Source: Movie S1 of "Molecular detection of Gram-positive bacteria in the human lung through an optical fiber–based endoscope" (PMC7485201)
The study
The authors made Merocy-Van, a vancomycin-based probe carrying an environment-sensitive merocyanine dye designed to fluoresce in hydrophobic surroundings such as bacterial membranes. They test it with a fiber endoscope that combines an imaging bundle and two fluid capillaries.

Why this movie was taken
It is one of three donor-lung tests. In an explanted, ventilated human lung, S. aureus was instilled into the lower lobe; control lobes received P. aeruginosa or saline (which one is shown here is not stated). After 60 min, the fiber was passed into the alveolar space and 1 µM Merocy-Van was delivered into the field of view, in the protocol as 5 × 100 µL, without washing. Top panel: control lobe; bottom: S. aureus lobe; "Baseline" is printed early on. Each tilted square is the fiber's field, 450 µm across its diagonal. Green: tissue autofluorescence; red: Merocy-Van channel (615–675 nm); overlaid. Captured at 8 frames per second; no clock or scale bar seen. A player bar and slide icons are screen-recording artefacts.

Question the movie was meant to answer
Does fluorescence in either channel change during probe delivery, when, and does it differ between the two lobes?

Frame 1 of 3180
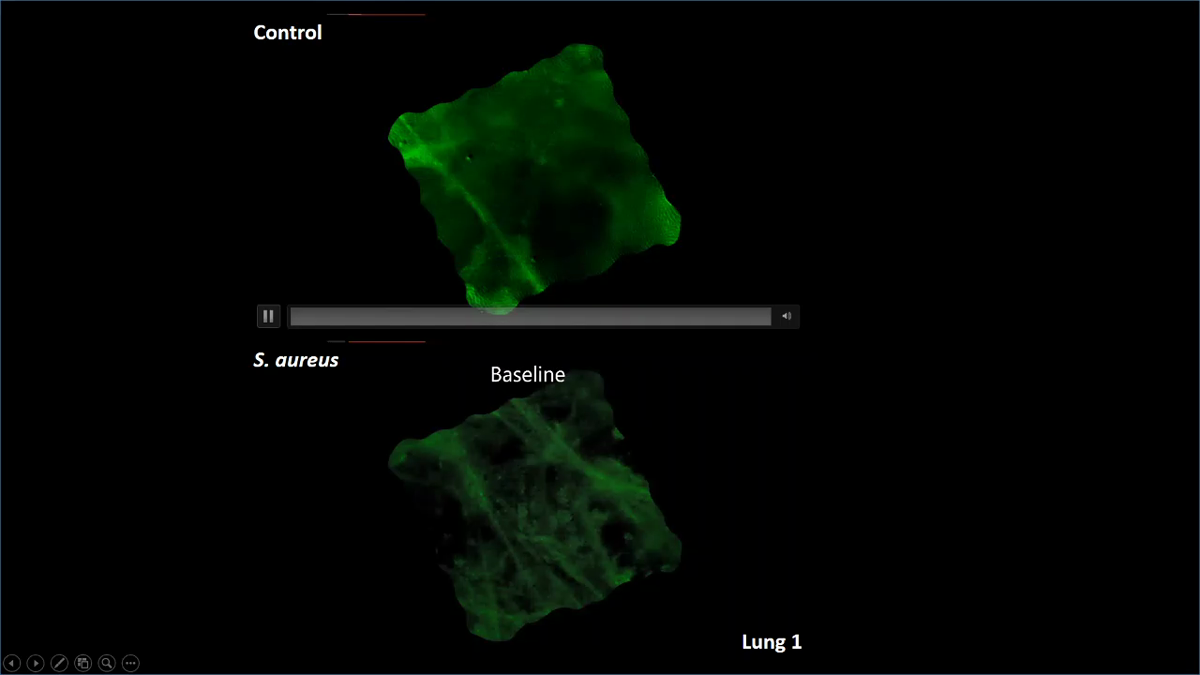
The alveolar region of an explanted human lung is being viewed from inside, in a control lobe and in a lobe given S. aureus. Its thin walls are supported by elastin and collagen, which let the air spaces stretch and recoil with each ventilator breath. Elastin is known to dominate lung autofluorescence at these wavelengths, so the matrix needs no stain.

Both lobes are at rest with respect to the probe: tissue autofluorescence is present, and I see no distinct Merocy-Van signal in either. The control field has one strong strand, probably an elastic fibre bundle, beside dim tissue and a dark area that is likely air space. The S. aureus field has several crossing strands with fainter, mottled material between them. These are different sites, so this contrast cannot be credited to infection. Bacteria, about 1 µm across and unlabelled, cannot be identified.

Merocy-Van will test whether bacteria can be revealed in place. Vancomycin binds D-Ala-D-Ala in Gram-positive wall precursors, which should bring the dye close to the membrane, where it brightens. The outer membrane of P. aeruginosa largely excludes vancomycin, and saline adds no target. Host membranes, lipid-rich surfactant or proteins could also brighten the dye, so the control lobe matters.

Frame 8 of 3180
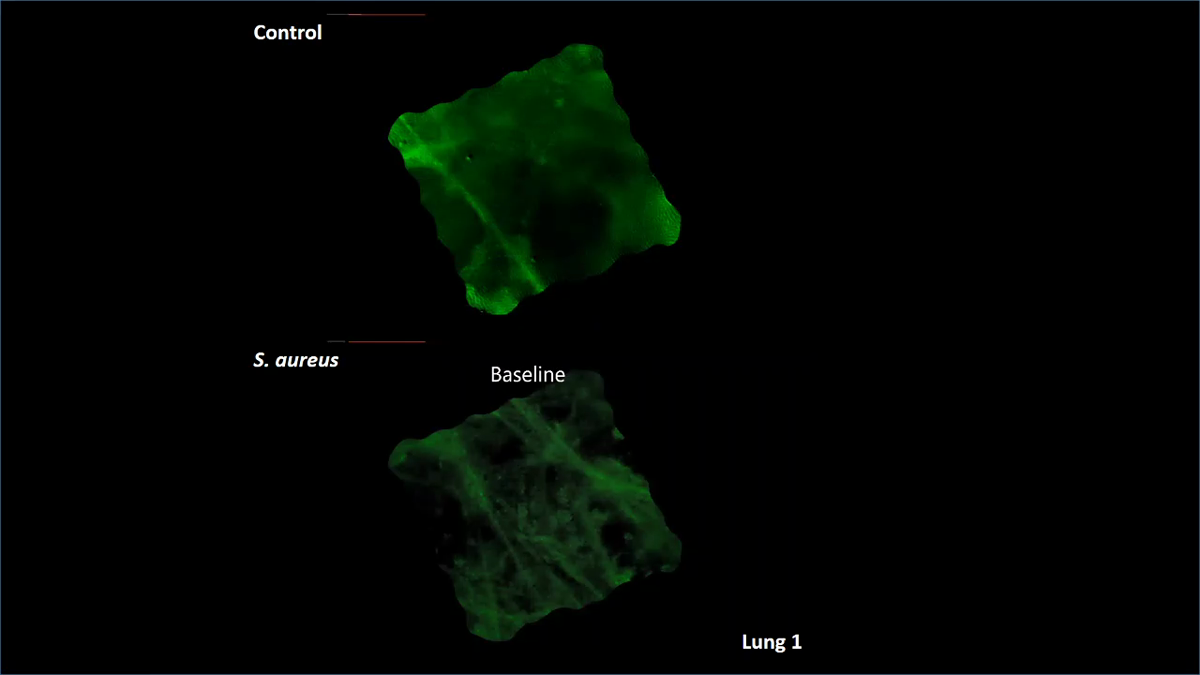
Neither lobe visibly changed: the elastin-rich strands, the mottled material between them in the S. aureus lobe and the dark probable air spaces keep their positions and brightness, and no Merocy-Van signal has appeared. The tissue is still in its pre-probe state, with "Baseline" still displayed.

The lack of movement says little about ventilation. A breath normally lasts seconds, and because this is a screen recording of video captured at 8 frames per second, these few frames may cover only one or two fiber images, or a paused start. The stillness therefore cannot show whether the lung is between breaths or whether the fiber tip is holding the alveolar wall in place. It does give a starting level for each site, against which later brightening can be judged.

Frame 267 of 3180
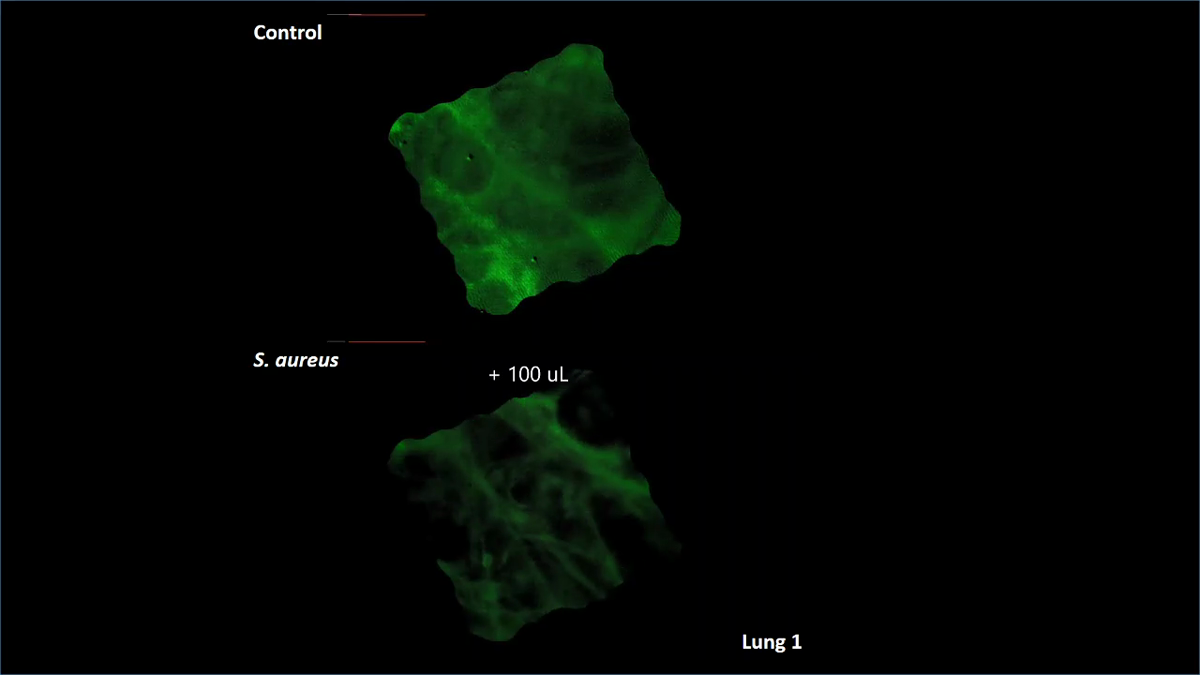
The first 100 µL of Merocy-Van is marked for the S. aureus lobe, yet neither lobe shows a clear probe signal. The dye may not have reached this site, or too little may yet be bound and in a hydrophobic setting to light up; unbound in water it should stay dim.

The S. aureus lobe's elastin strands held still for roughly a hundred frames after "Baseline" left, then the whole field blurred into a smooth haze within a few frames and sharpened again, slightly rearranged, with a dark rounded space at one edge. Incoming fluid probably pushed the alveolar walls away from the tip or moved air, and the delay could be the capillary's dead volume.

Movement alone does not prove delivery, however. The control lobe deformed while still marked "Baseline": its strong strand broadened and shifted, and rounded outlines about 100 µm across appeared, perhaps small air spaces or bubbles. Ventilation or tip drift could do this. Its more even look came partly at one step as the player started, when all display channels lifted over unchanged structures, so that rise reports neither probe nor tissue.

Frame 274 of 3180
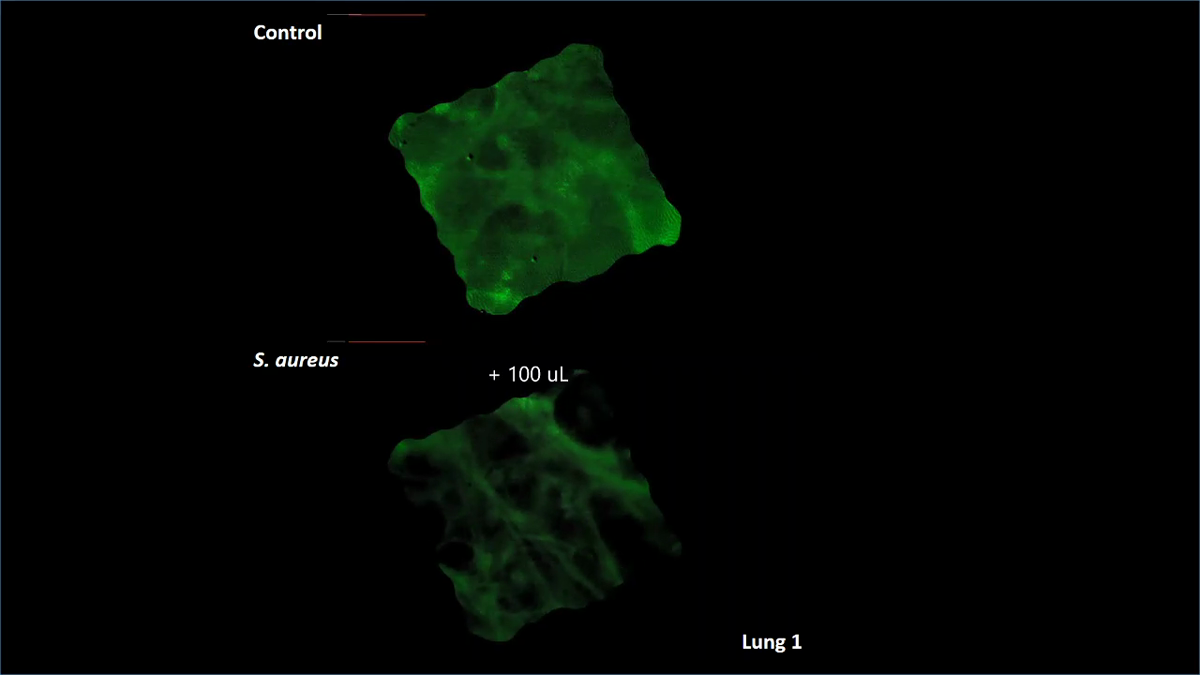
The control lobe is now shown as a different view of its alveolar tissue, while Merocy-Van still gives no distinct signal in either lobe. As "Baseline" left the control panel, the whole tissue pattern was replaced at once and then held: the roughly 100 µm rounded outline and the broad dark area gave way to several smaller rounded dark areas, with bright tissue on the opposite side. So complete a change exactly at the label change is most likely a join between two recordings, the second probably belonging to the first dose, so it should not be read as a slip of the tip or a pull on the wall. How much time passed in between is unknown, and the new tissue level is a fresh starting point rather than a response.

The S. aureus lobe changed less. Its main elastin strands and the earlier rounded space stayed, but a second, smooth-rimmed dark space about 50 µm wide formed at the opposite edge. Human alveoli are typically near 200 µm across, so this is probably an air bubble in the instilled fluid, though a partly viewed air space would look similar.

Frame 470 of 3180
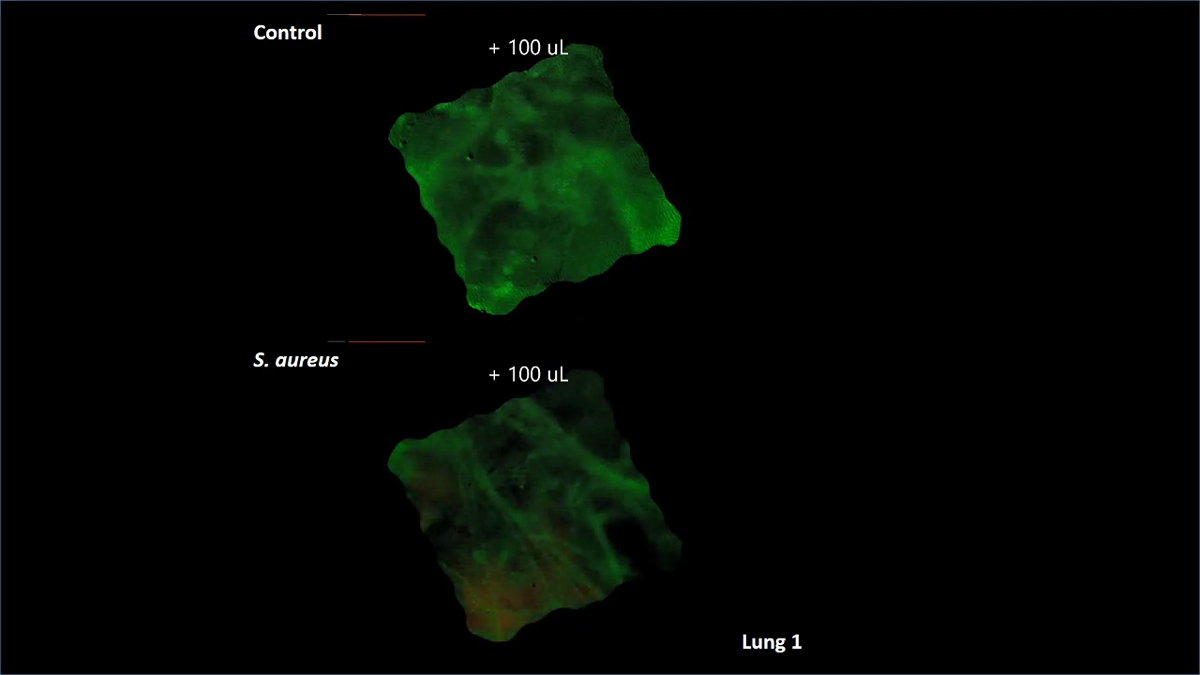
Merocy-Van has begun to light up in the S. aureus lobe, while the control lobe, now also marked with its first 100 µL, shows no clear probe signal. The S. aureus lobe first lost its two smooth-rimmed dark spaces quickly, with the main elastin strands still in place. This supports their being air bubbles, probably displaced or flooded by fluid. Only later did a faint probe signal appear at one corner; it strengthened steadily and spread between the strands, with a second patch along the adjoining edge.

This slow, one-sided rise probably combines dye arrival with gradual binding that brings the dye into hydrophobic surroundings. The signal is a diffuse haze, not bacterium-sized points, so bound S. aureus, surfactant, host membrane or proteins, and unwashed dye all remain possible.

The control's tissue pattern is largely steady. Its lack of signal favours a bacterial contribution, but the labels do not prove that equal dye has reached both sites.

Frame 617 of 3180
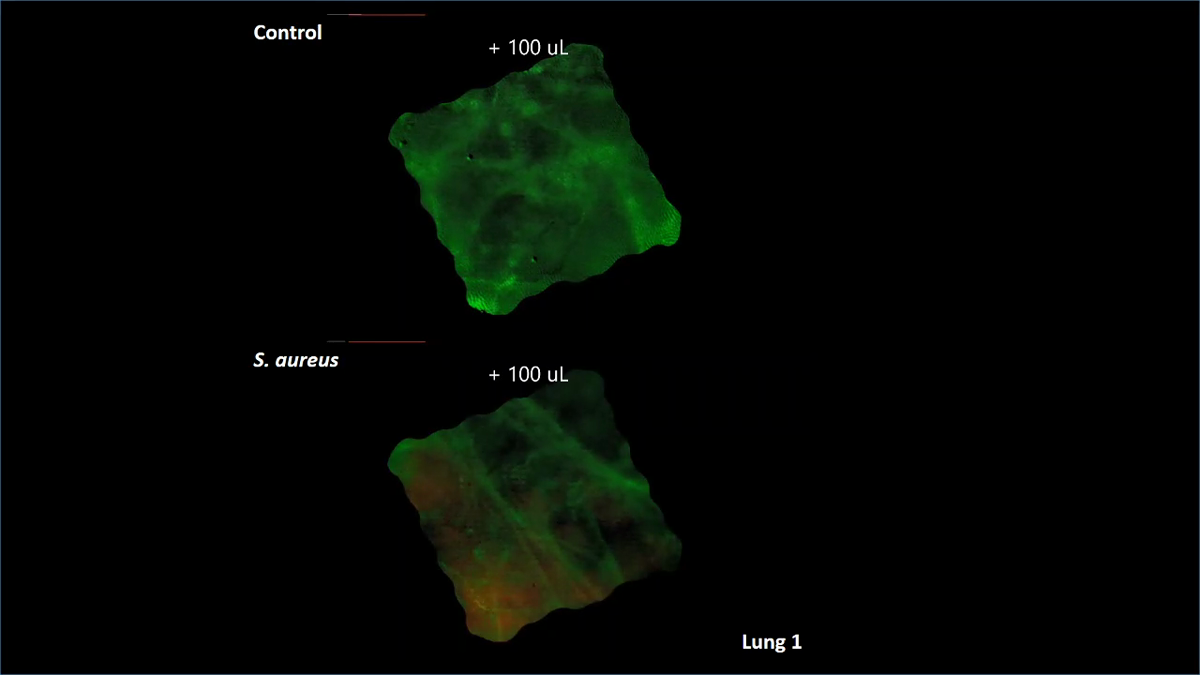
Merocy-Van signal keeps building in the S. aureus lobe with no new dose marked, so dye from the first 100 µL is probably still arriving, binding, or both. The two earlier patches brightened gradually and broadened. Later, a weaker signal emerged on the far side of the main elastin strands, around the dark space there, which shrank and lost its sharp border. Dye-bearing fluid or tissue probably moved into that space; the adjoining strand also blurred, so some movement is likely.

The largest strands remain mostly autofluorescent, with probe signal chiefly between them. This argues against strong dye binding to elastin, but not against surfactant, cell membranes or proteins. The haze still has no bacterium-sized points, and without washing, binding cannot be separated from accumulation.

The control lobe's tissue shifted and softened slightly, yet shows no clear probe signal. The difference between lobes has therefore widened at the same marked dose, though local dye exposure remains unknown.

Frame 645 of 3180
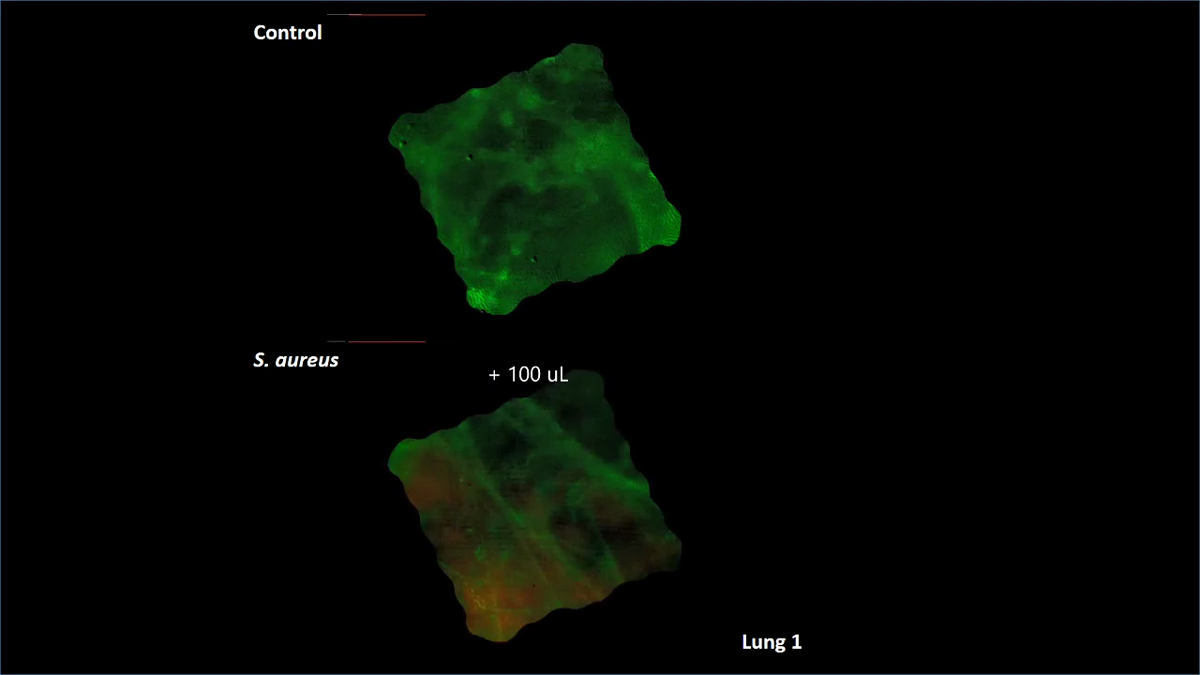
Merocy-Van signal in the S. aureus lobe keeps building at the pace it had before: its mean level rose by several percent over this short interval, in the same patches between the elastin strands and with nothing moving. Dye from the first 100 µL is therefore probably still arriving or binding, and neither supply nor sites has visibly run out.

The control lobe still shows no clear probe signal. Its tissue first shifted noticeably while the first-dose label was still up, under ventilation, hand movement or fluid. Then, just after that label left the screen, the broad dark area and the bright tissue beside it were replaced in one step by a different outline. As at the end of "Baseline", this is most likely a join to a new recording, probably the one for the next dose, so the wider dark area should not be read as the alveolar wall moving. No new dose is yet marked, and the elapsed time is unknown.

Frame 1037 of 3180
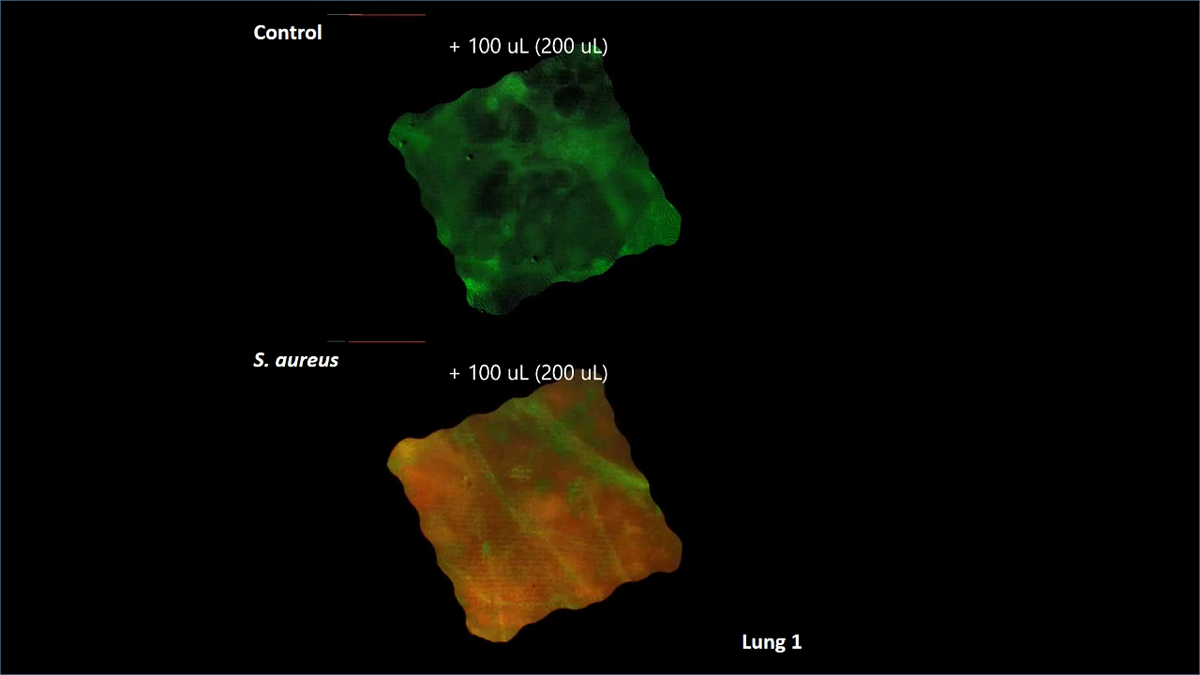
Merocy-Van now lights up the whole S. aureus field, while the control lobe shows no clear probe signal at the same marked total of 200 µL. On the first dose alone the S. aureus lobe had gone on brightening slowly, its mean probe level rising by nearly half, and a rounded dark space between the strands stayed sharp. That space vanished exactly as the first-dose label cleared, where the panel most likely passes to a new recording, so its loss, perhaps of a bubble, was not witnessed.

Under the second dose the level was nearly steady for about 60 frames, then climbed several times faster than before and filled the previously dim far side. The main elastin strands stayed in place, so tissue shift is not the cause. The acceleration shows that dye supply, rather than binding sites, had been limiting the signal.

The control was marked with its second dose earlier, yet gained only tissue movement and clearer rounded dark spaces, roughly 40–80 µm wide. If these hold air, dye may be reaching that site poorly. The contrast favours S. aureus binding, but the unwashed, field-wide haze could still include dye in fluid, surfactant or host membranes.

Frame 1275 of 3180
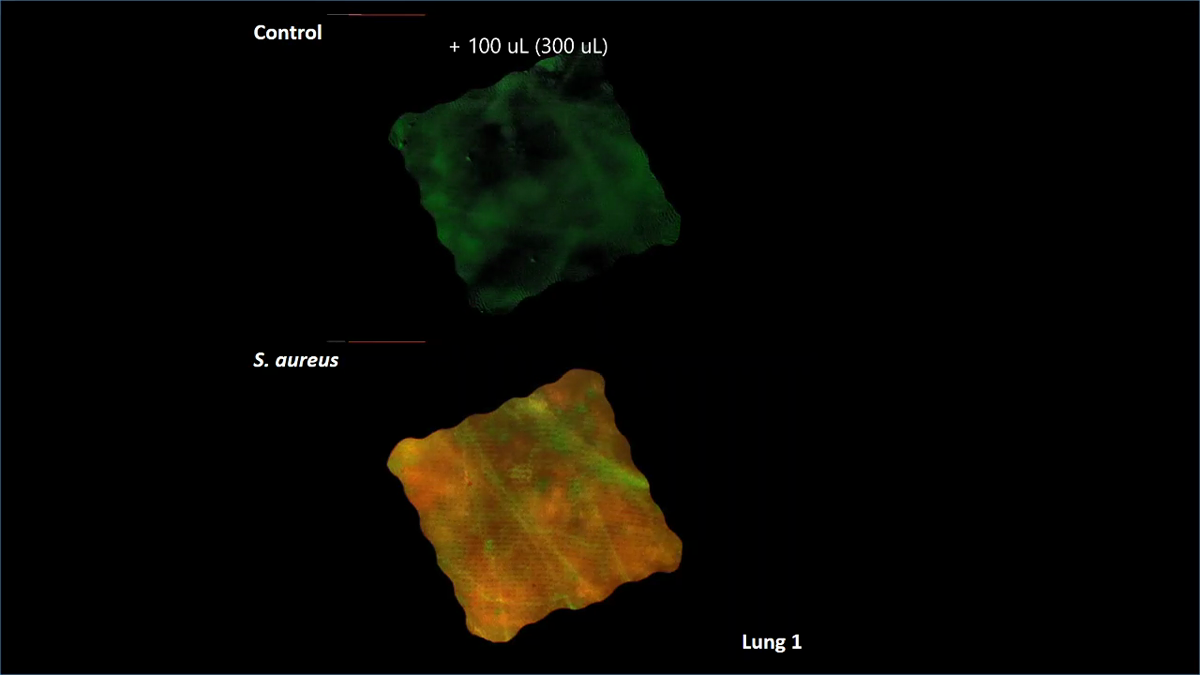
The S. aureus lobe gains Merocy-Van signal much more slowly now, while the control lobe shows no clear probe signal even with 300 µL marked. The haze in the S. aureus lobe became only about an eighth brighter, with the autofluorescence channel rising at least as fast, which may be dye emission spilling over or moving material. A small dark spot appeared and faded, probably a bubble or a tissue shift. The main elastin strands stayed put, though one thinner strand lost definition. Dye supply or binding has probably slowed again; the second-dose label has now gone, but no new dose is marked.

The control lobe's rearrangement at the third-dose mark fell exactly in the gap between labels and is most likely a join to a new recording. Within that recording its autofluorescence later dropped abruptly to about half, a curved rim over 100 µm across appeared, and blurred tissue partly returned. Fluid, air or a ventilator breath probably separated the alveolar wall from the fiber. That weakens this late control as a test of tissue binding. If the gap holds dye-bearing fluid, its darkness would fit unbound dye being dim in water; if air, it tells us little.

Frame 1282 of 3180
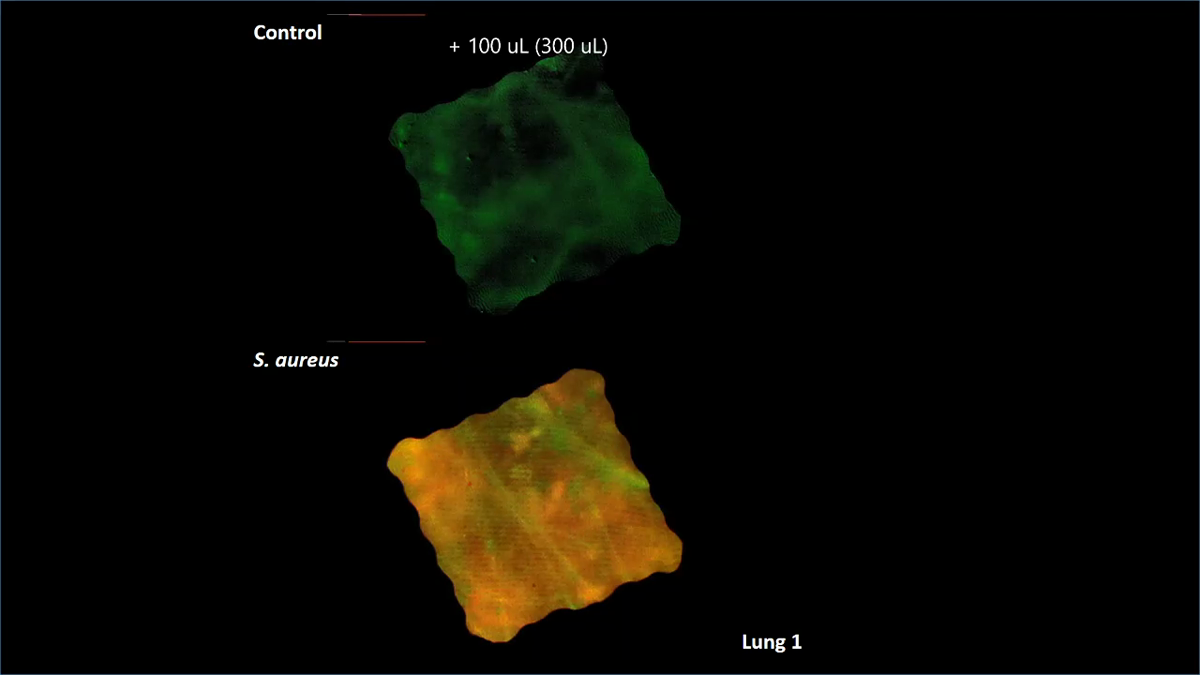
The S. aureus lobe is now probably shown in a new recording, while Merocy-Van still gives no clear signal in the control lobe. The field hardly changed at first; then, in the gap after the second-dose label left, both channels stepped up at once by about a seventh, several small autofluorescent spots blurred into the haze, and a compact patch roughly 30 µm across was present between the upper strands. The main elastin strands kept their positions, so the fiber still faces the same site.

Because this step falls where labels change, it is most likely a join between recordings, and nothing here shows the patch arriving or the haze brightening. Dye may have gone on binding, and fluid or mucus may have shifted, during time that is not shown; a different display or exposure setting could also lift both channels together. The new level is therefore a fresh baseline for the next dose. The patch is far larger than one bacterium; it might be a host cell cluster, debris or bacterial aggregate.

The control tissue shifted only slightly, its dark spaces persisting.

